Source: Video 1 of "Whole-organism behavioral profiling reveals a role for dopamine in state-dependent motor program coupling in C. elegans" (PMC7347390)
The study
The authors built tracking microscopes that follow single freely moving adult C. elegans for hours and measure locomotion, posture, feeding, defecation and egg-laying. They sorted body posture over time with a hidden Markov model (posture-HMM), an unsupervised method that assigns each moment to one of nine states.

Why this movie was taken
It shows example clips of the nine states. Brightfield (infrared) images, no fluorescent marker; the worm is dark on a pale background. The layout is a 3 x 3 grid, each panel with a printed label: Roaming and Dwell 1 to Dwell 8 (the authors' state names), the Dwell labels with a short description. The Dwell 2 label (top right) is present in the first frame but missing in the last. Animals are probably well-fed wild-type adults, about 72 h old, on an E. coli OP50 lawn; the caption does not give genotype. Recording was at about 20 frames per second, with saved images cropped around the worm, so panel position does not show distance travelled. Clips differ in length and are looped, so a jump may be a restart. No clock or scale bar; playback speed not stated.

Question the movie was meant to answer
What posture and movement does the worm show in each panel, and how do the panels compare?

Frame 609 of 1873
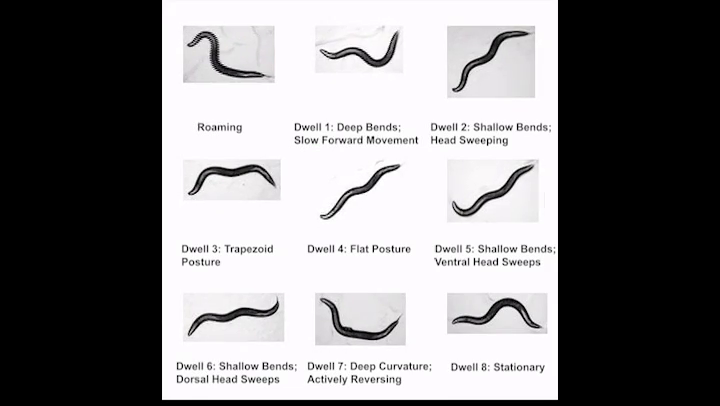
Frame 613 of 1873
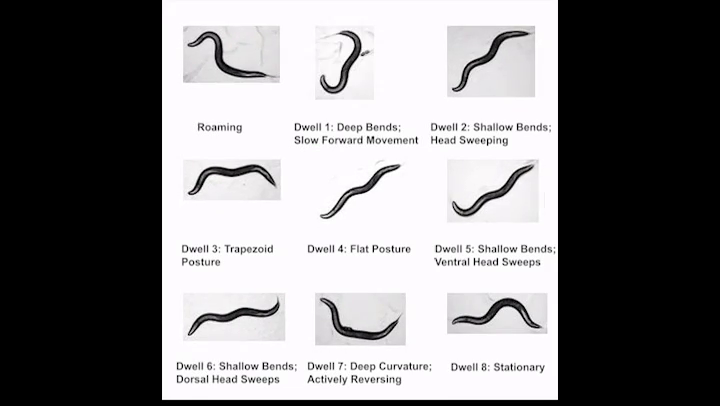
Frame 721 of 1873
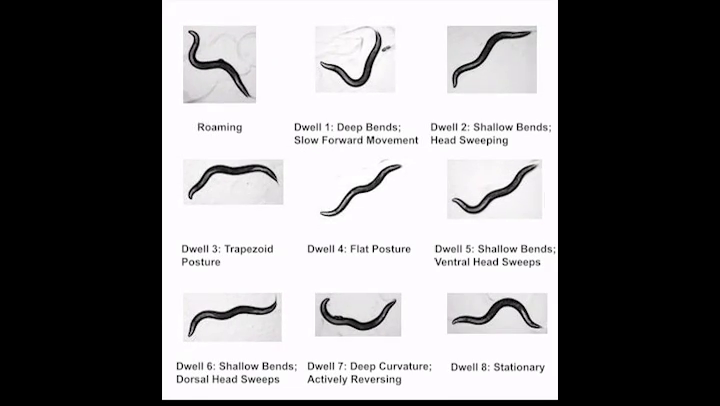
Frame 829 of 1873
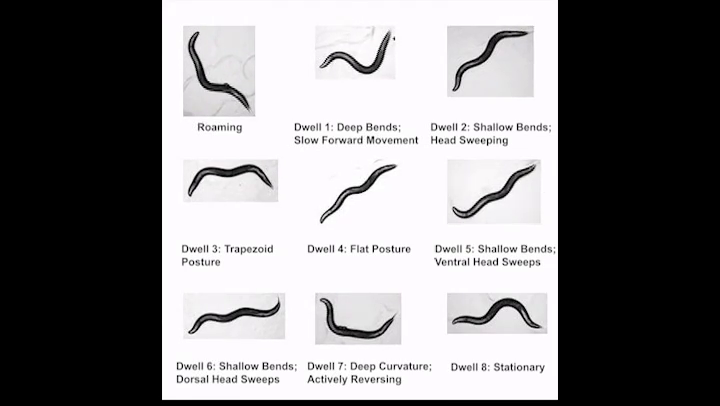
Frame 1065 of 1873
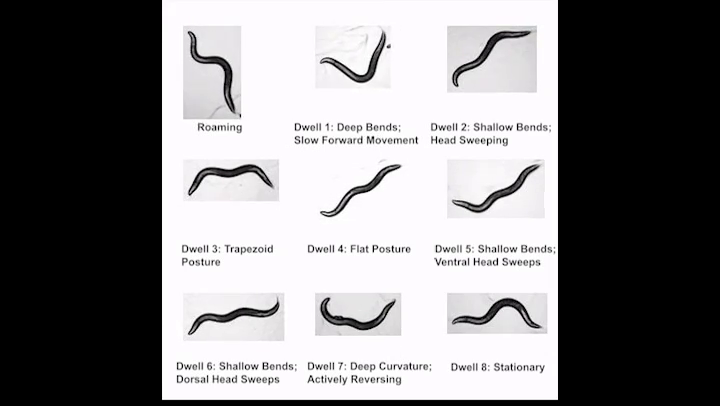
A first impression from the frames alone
Probable single egg released during forward crawling, on the outside (convex side) of a body bend. Seen: the mid-body outline is smooth at frame 691, and a rounded bump stands out near the expected vulval position by about frame 697. The bump slides tailward along the body and ends as a speck on the lawn, so it is not body tissue. It appears on the convex side of the local bend, and the forward wave continues. Known: the vulva is ventral and near mid-body, and other work reports vulval-muscle activity phased with body bends. Inference: if this is an egg, the ventral body-wall muscle beside the vulva was probably relaxed or stretched at release, so one event shows egg-laying nested inside an ongoing crawl at a particular bend phase. The background says egg-laying was measured but does not mention an egg in this clip.

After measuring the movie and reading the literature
A roaming worm lays one egg mid-crawl
In one of nine clips a crawling worm very probably lays a single egg while the egg-laying side of its mid-body is on the outside of a bend, a timing the same paper already measured across many eggs.

What cannot be tested comes first. This is one event in one worm. The shell and vulva are not resolved, no muscle signal was recorded, and no other movie exists. So the movie cannot show a phase preference, a relaxed muscle, or that laying caused slowing.

What is seen is clear. In the roaming panel the outline is smooth at frame 693, and at 697 a bump stands out on one side at 54% of body length, where the vulva is expected. The sudden one-sided widening is 1.18 pixels, against at most 0.88 elsewhere in the clip and 0.95 in the eight dwelling panels, so it occurs in 1 of 9 panels. Width alone is weaker evidence, because its range overlaps the start of the clip and one moment in Dwell 4. The track settles the matter: the bump slides to the tail and stays behind as a speck, nearly fixed relative to the lawn. The lawn there was bare before the worm covered it. An egg is by far the best explanation.

The bump lies on the outside of the bend, 12-16 frames after the curvature peak at the vulva position, roughly 195-218 degrees where 180 is greatest stretch. That the neighbouring ventral muscle was relaxed is an inference from shape.

The first reader said that the wave continues. It does, but forward speed falls from 37 to 11 percent of body length per 100 frames and recovers by about 930. This is the deepest sustained slowing in the clip, but it is not locked to the egg: windows starting before release give a similar or larger drop, and a sharper short drop near 1121 has no egg.

None of this is new biology. The source paper detects eggs by this sudden widening. Fig. 6F shows roaming eggs strongly biased to one phase, and Fig. 6-figure supplement 1 shows that roaming postures overall are near uniform in phase and that posture converges at the moment of laying. The paper also plots slowing after roaming eggs. Collins et al. 2016 had placed egg-linked vulval muscle activity from about 225 degrees, with adjacent wall muscle more relaxed. The first reader's proposed test, many events aligned to bend phase, has therefore been done. What remains is an unannotated example of it in the paper's own Video 1.

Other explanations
1) Egg or debris already on the lawn: under 2%. The site is bare before the worm covers it, and the object first appears at mid-body. A gap remains: the site is hidden by the worm for about 100 frames.
2) Vulval protrusion or body tissue: under 1%. It slides from 54% to 91% of length and is left behind.
3) Splice or compression artefact: under 1%. Background and posture are continuous; loop restart is at 1501.
4) Convex-side release is chance in this event: cannot be excluded from n = 1. The paper's many-event test supports a real bias.
5) Slowing unrelated to the egg: about 35%. Against a tight link: my first draft's comparison (largest other drop 9) used too few windows. Over all 145 starts the drop is 25.6 at 697 but 27.5 at 681 and 22.4 at 641, so it is not time-locked; the largest drop more than 200 frames away is 14.1. In short windows the drop at 697 is only 13.7, below 23.1 at 1121 with no egg. For a link: it fits the direction of Fig. 2-fig. supp. 6B.

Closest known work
Nearest: PMC7347390 (source, opened): same convex-type mid-body posture, phase bias and slowing, from many eggs. Left as new: only that Video 1 contains this unannotated egg.
PMC5142809 (Collins et al. 2016, opened): vulval-muscle and VC transients with egg release start at about 225 degrees, adjacent wall muscle more relaxed. Same: phase range (here about 195-218). Differs: calcium imaging; speed there falls about 1 s before release and recovers right after, whereas here the slow spell is mainly after release.
PMC10081309 (passages opened): HSN drives speeding around egg-laying and later slowing; passages read do not address release phase.
PMC11722301 (passages opened): stretch and pressure effects on egg-laying; passages read do not address release phase.
Hardaker et al. 2001: cited by the source for slowing; not opened.

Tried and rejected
Whole-body phase from principal components of curvature: not used, unwrapped phase jumped in the slow spell. Static width excess as sole evidence: overlaps background. "Largest speed drop" from a restricted set of windows: replaced by all windows. First dwelling-panel width tests: crops cut worms or included the black border, so discarded and rerun with no worm touching the crop edge. One montage failed, rerun. Dwell 1 and Dwell 7 show dark objects beside the worm, already there in the first frames viewed, so no release is seen. Time in seconds not used: playback speed unstated.

